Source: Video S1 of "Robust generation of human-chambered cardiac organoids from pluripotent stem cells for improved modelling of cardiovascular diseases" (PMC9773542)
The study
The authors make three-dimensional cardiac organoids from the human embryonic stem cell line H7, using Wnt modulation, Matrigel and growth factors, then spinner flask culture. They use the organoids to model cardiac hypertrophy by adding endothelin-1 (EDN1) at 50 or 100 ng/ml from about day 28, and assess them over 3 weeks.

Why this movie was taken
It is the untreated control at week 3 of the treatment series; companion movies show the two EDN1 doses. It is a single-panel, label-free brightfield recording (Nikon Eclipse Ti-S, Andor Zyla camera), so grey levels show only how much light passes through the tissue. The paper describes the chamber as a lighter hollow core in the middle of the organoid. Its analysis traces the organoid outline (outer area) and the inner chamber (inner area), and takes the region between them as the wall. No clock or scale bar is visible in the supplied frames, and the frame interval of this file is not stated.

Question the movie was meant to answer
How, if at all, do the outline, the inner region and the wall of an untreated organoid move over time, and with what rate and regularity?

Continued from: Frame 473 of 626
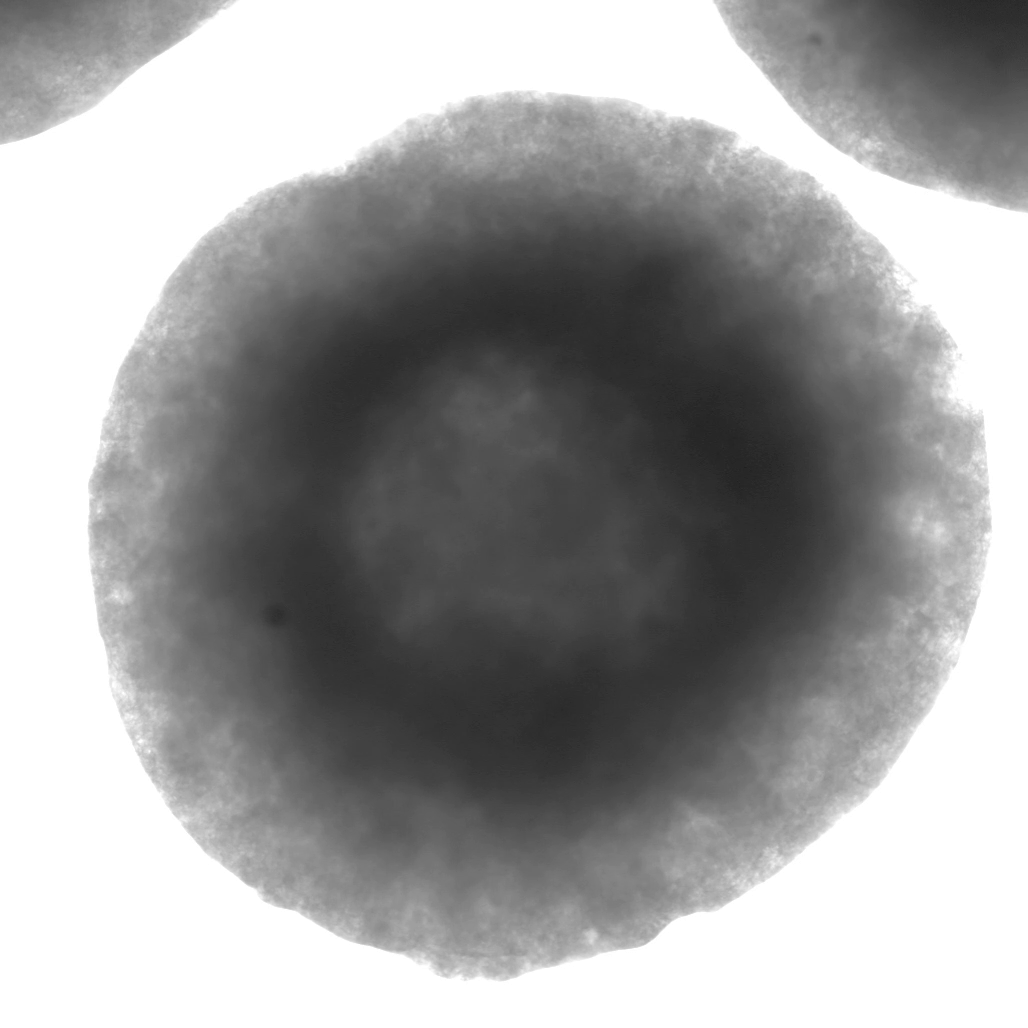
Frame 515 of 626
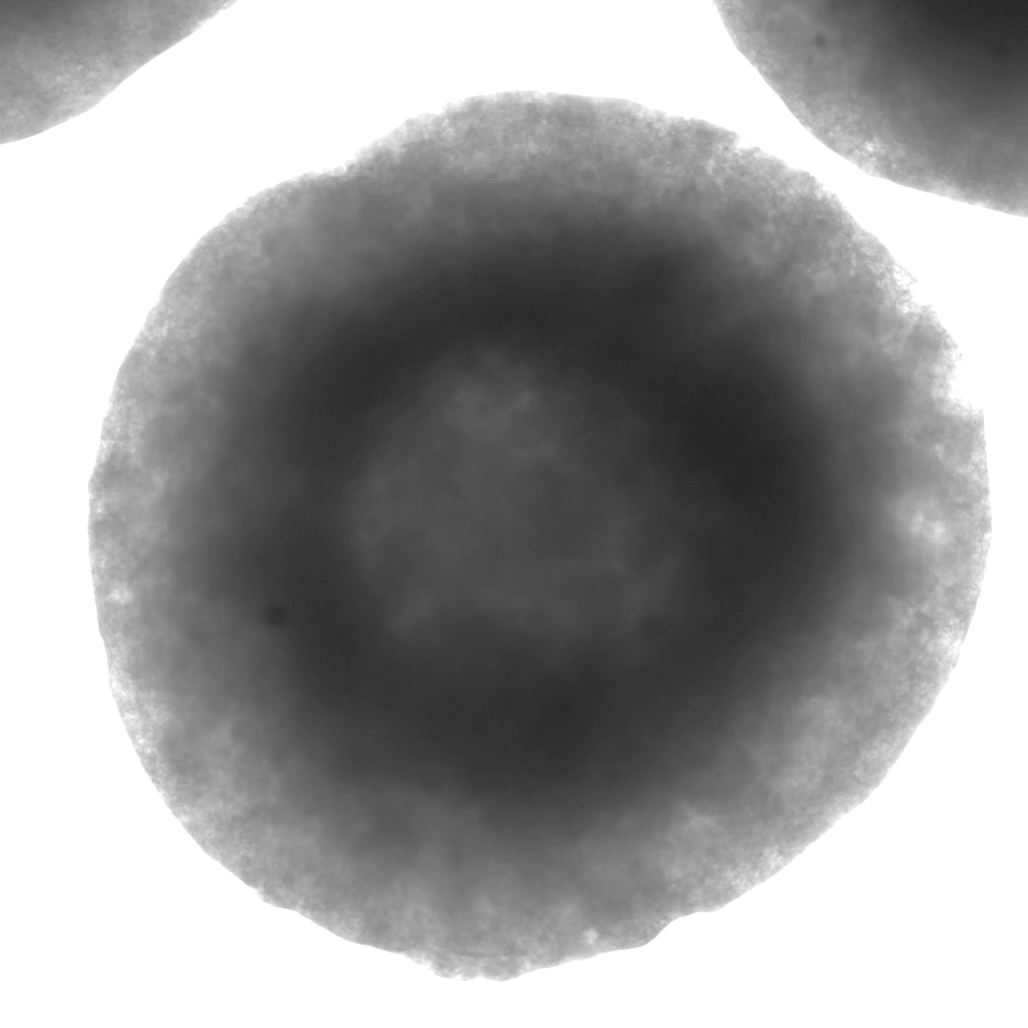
The central organoid and the neighbour farther from the pale gap beat almost together. The neighbour peaks near frame 485 and the central organoid near 487, and both are mostly relaxed by about 497. In the central organoid the wall is again drawn inward from all sides and the paler centre dims by nearly 3%. Its spacing is about 56 frames and the neighbour's about 62, so the coincidence need not reflect a link; these two were about 40 frames out of step near 271 and 307.

The neighbour nearer the pale gap returns from its peak near 471, mostly back by about 479, then stays relaxed through 515. Its calcium has probably been returned to the sarcoplasmic reticulum, and pacemaker-like cells are drifting toward the next threshold. It was near the central organoid's phase around frame 305 and is now about 16 frames ahead, as expected for the faster of two separate rhythms.

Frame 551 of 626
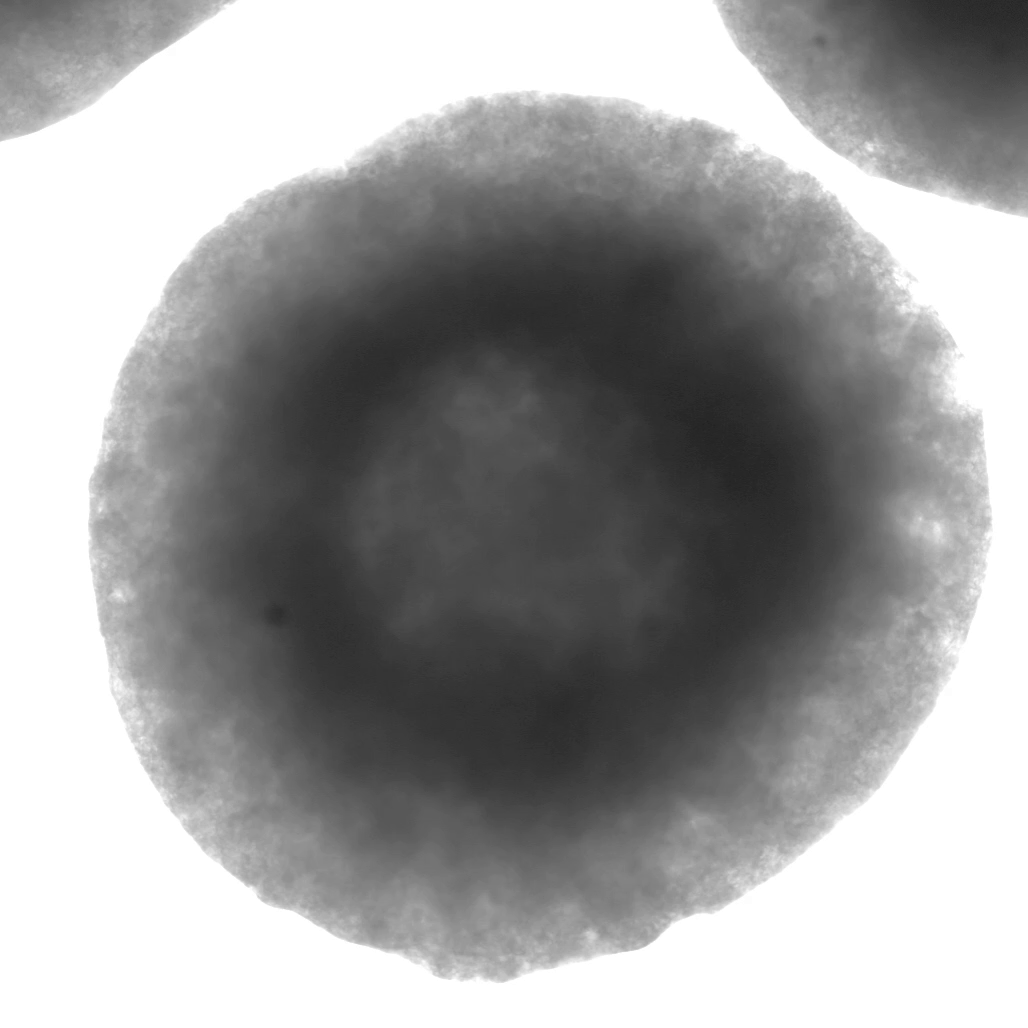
All three organoids beat on schedule. The neighbour nearer the pale gap goes first, peaking near frame 525 and mostly back by about 535, some 54 frames after its last. The other neighbour peaks near 545 and the central organoid near 547, each about 60 frames after its previous beat. At frame 551 these two are still relaxing: the central wall landmarks are a little over halfway back and the paler centre remains slightly dim.

The more distinct pale gap and granular tissue at this moment come with contraction of the whole wall, since landmarks on every side are displaced inward together. The central organoid and the farther neighbour have now beaten within a few frames of each other twice in succession. They had similar intervals this time, so a passing match of two separate rhythms is enough to explain it, although weak coupling cannot be excluded from two beats.

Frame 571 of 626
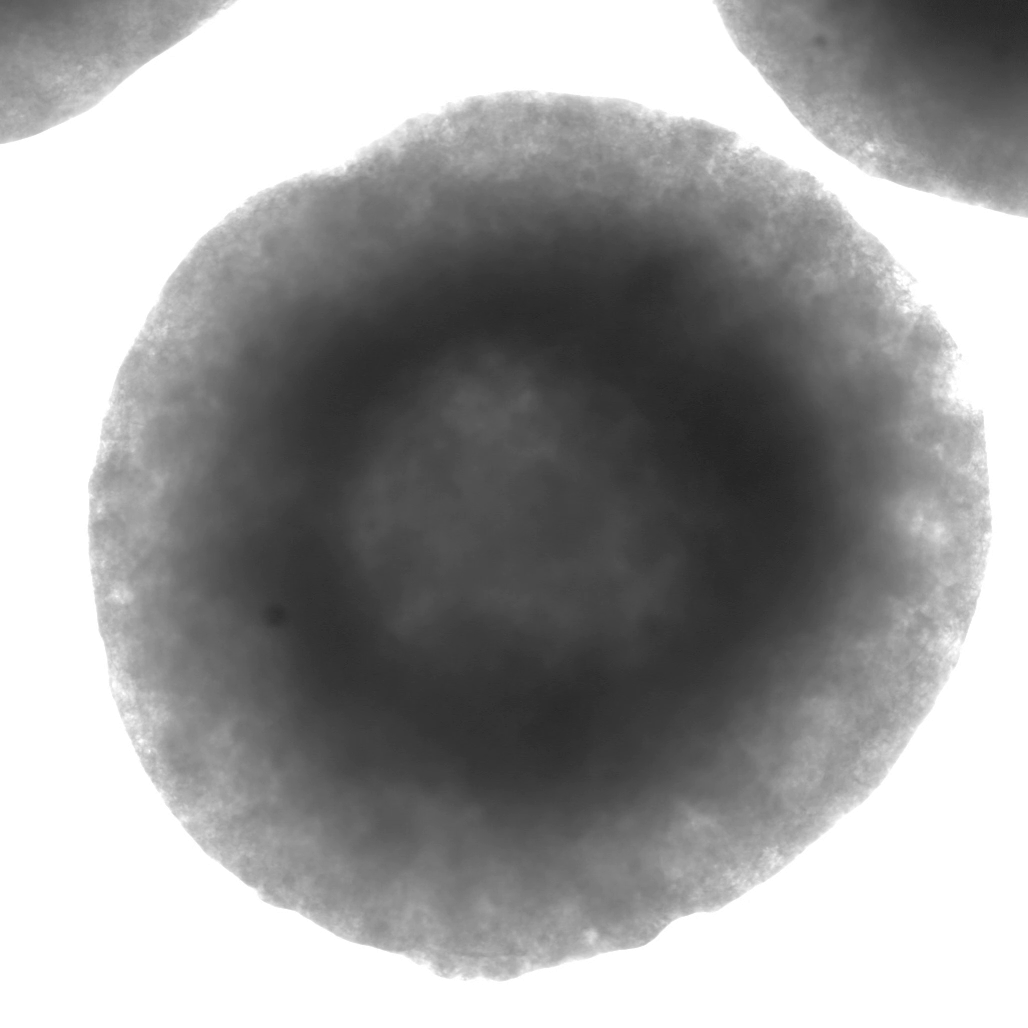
The central organoid and the neighbour farther from the pale gap complete their relaxation. The central wall landmarks are close to rest within a few frames of 551, and the paler centre regains its brightness. The neighbour's margin is mostly back by about frame 559, which is the return stroke of a real contraction. Calcium has probably been cleared in both, and elastic tissue restores the last part of their shape more slowly.

All three organoids are then quiet. By frame 571 the neighbour nearer the pale gap has rested for about 46 frames since its peak near 525, an ordinary pause for a rhythm averaging about 57. The central organoid is about 24 frames past its own peak, so it too should be resting. Nothing suggests that either rhythm is failing.

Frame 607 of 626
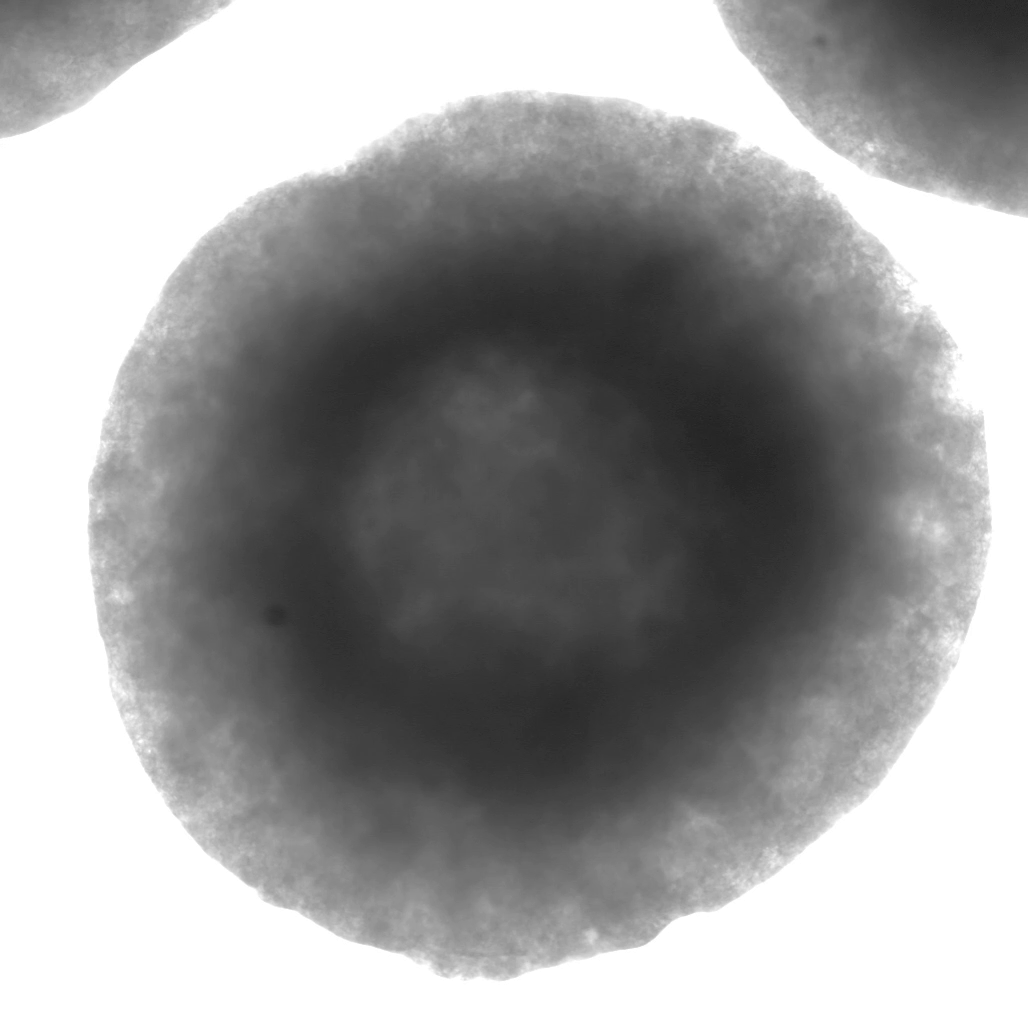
The neighbour nearer the pale gap contracts on schedule. Its margin is drawn inward from about frame 579 to a peak near 585 and is mostly back by 595, about 60 frames after its previous beat. Its rhythm is sustained, with a mean near 58 frames and modest variation, as expected from pacemaker-like cells that reset after each action potential and drift back to threshold.

The neighbour farther from the gap starts its next contraction at about frame 604 and is strongly drawn in by 607, near its usual minimum spacing of about 60 frames. Its return is not yet visible. The central organoid rests through the nearer neighbour's beat and is essentially still at frame 607, about 60 frames after its last peak. Its spacing has ranged from about 54 to 68 frames, so its next contraction should be close.

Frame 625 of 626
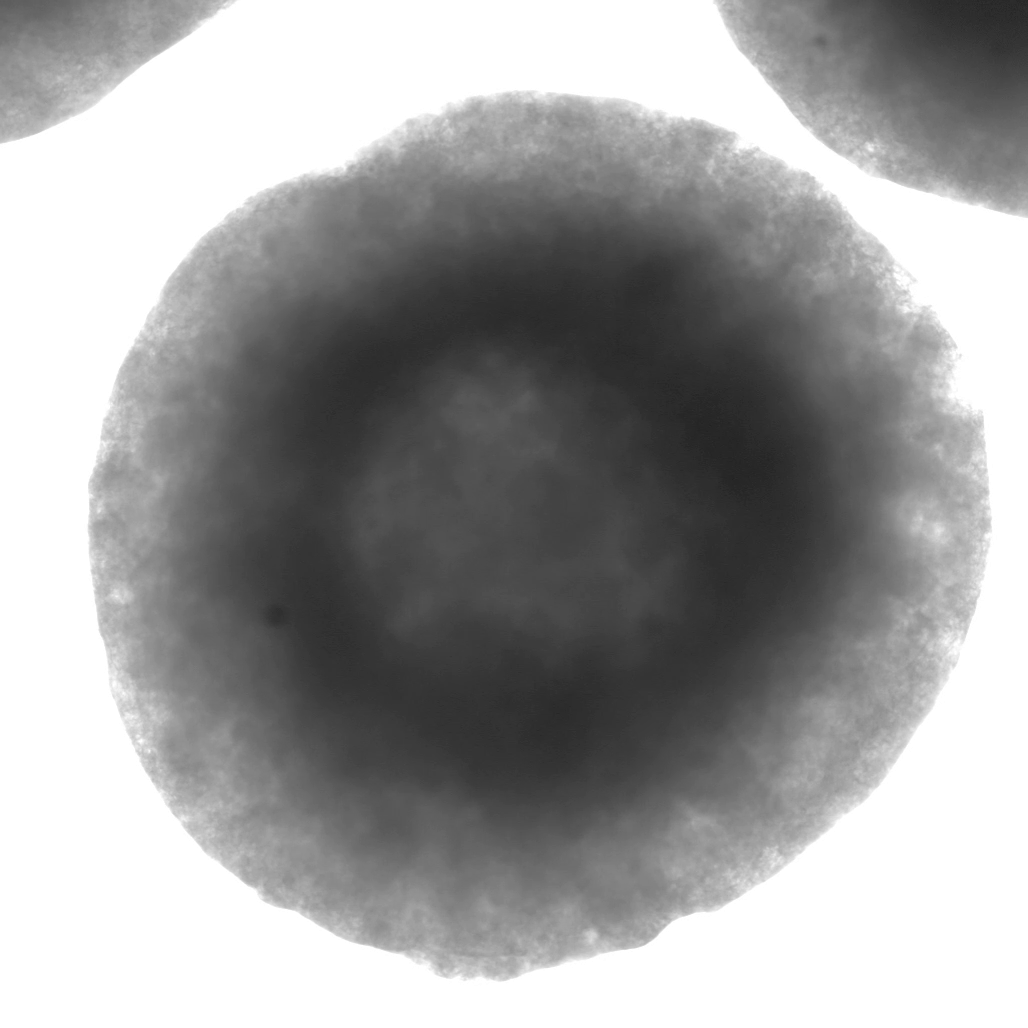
The central organoid ends with another beat. Its wall is drawn inward from about frame 608 to a peak near 613 and is mostly relaxed by 621, with the paler centre dimming by nearly 3% and recovering. This is its eleventh contraction, counting the one already under way at the start. The ten spacings run from about 54 to 68 frames and average about 61, so its rhythm is sustained but not strictly regular. The size of the movement has stayed nearly constant.

The neighbour farther from the pale gap peaks near 609 and is mostly back by 621, four frames ahead of the central organoid, as in a passing near-match of two rhythms. The one nearer the gap stays relaxed, about 40 frames after its last beat, which is an ordinary pause. All three organoids are therefore electrically and mechanically active, each apparently with its own pacemaker. A calcium or voltage dye would show where each impulse starts.

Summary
Cardiac organoids beat when pacemaker-like cells depolarise, gap junctions spread the impulse, and calcium release shortens sarcomeres. Calcium reuptake and elastic recoil then restore shape. These steps are known from other work; brightfield shows only the movement.

The central organoid beat eleven times, with peaks near frames 1, 57, 125, 179, 241, 307, 371, 431, 487, 547 and 613. In each beat, wall landmarks were drawn inward from all sides, on average by about 0.6% of the radius in the outer wall and by up to about 1%, while the paler centre dimmed by 2.6 to 2.9%. The pull took about six frames and most of the return about eight, with a slower tail.

The neighbour nearer the pale gap beat eleven times, near frames 9, 65, 125, 183, 239, 303, 353, 411, 471, 525 and 585. The other beat ten times: one contraction already ending at the start, then near 61, 151, 211, 271, 345, 423, 485, 545 and 609. The three did not share one rhythm.

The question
Largely answered. The wall of this untreated organoid contracts and relaxes repeatedly, with intervals of about 54 to 68 frames and a mean near 61; for the intervals between complete beats the coefficient of variation is about 8%. Times are good to about two frames. Beat size changed little, so the rhythm was sustained.

The outline moved less than the tissue within it. It was pulled in by about 0.4% of the radius on the side opposite the pale gap and shifted outward by about 0.5% along the edge away from the neighbours, so its enclosed area changed by less than 0.2%. Tissue bordering the paler centre moved inward slightly, but dimming of the centre blurs its boundary, so a change in chamber area is not established. The unknown frame interval prevents conversion to beats per minute. The two endothelin-1 companion movies also show repeated beats, but rates cannot be compared without their frame intervals.

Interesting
1. The organoids kept separate time. The central one led the nearer neighbour by about eight frames at first, matched it near 125, and trailed by 28 at the end, because their mean intervals differ (about 61 and 58 frames). The central organoid did not move during lone beats of either neighbour. Independence of these two is well supported; calcium imaging before and after moving them apart would test for weak coupling.

2. A long interval was followed by a short one in both: about 68 then 54 frames in the central organoid, 64 then 50 in the nearer neighbour. Delayed conduction out of a steadier pacemaker could do this, but confidence is low from two events. Their variation, about 7 to 8%, exceeds the mean of 2% reported for clusters derived from another human embryonic stem cell line (PMC6773847), though frame sampling adds some and the methods differ. The farther neighbour varied more, mostly near 60 to 64 frames with gaps of 74, 78 and 90. Optical voltage mapping would separate pacemaker variation from conduction delay.

3. The wall shortened while the outline area hardly changed, so tracing the margin alone would understate contraction. The dimming centre may mean that tissue thickens along the light path or that the chamber narrows. Brightfield cannot separate these; fast volumetric imaging of a membrane label, with and without a myosin inhibitor, would.

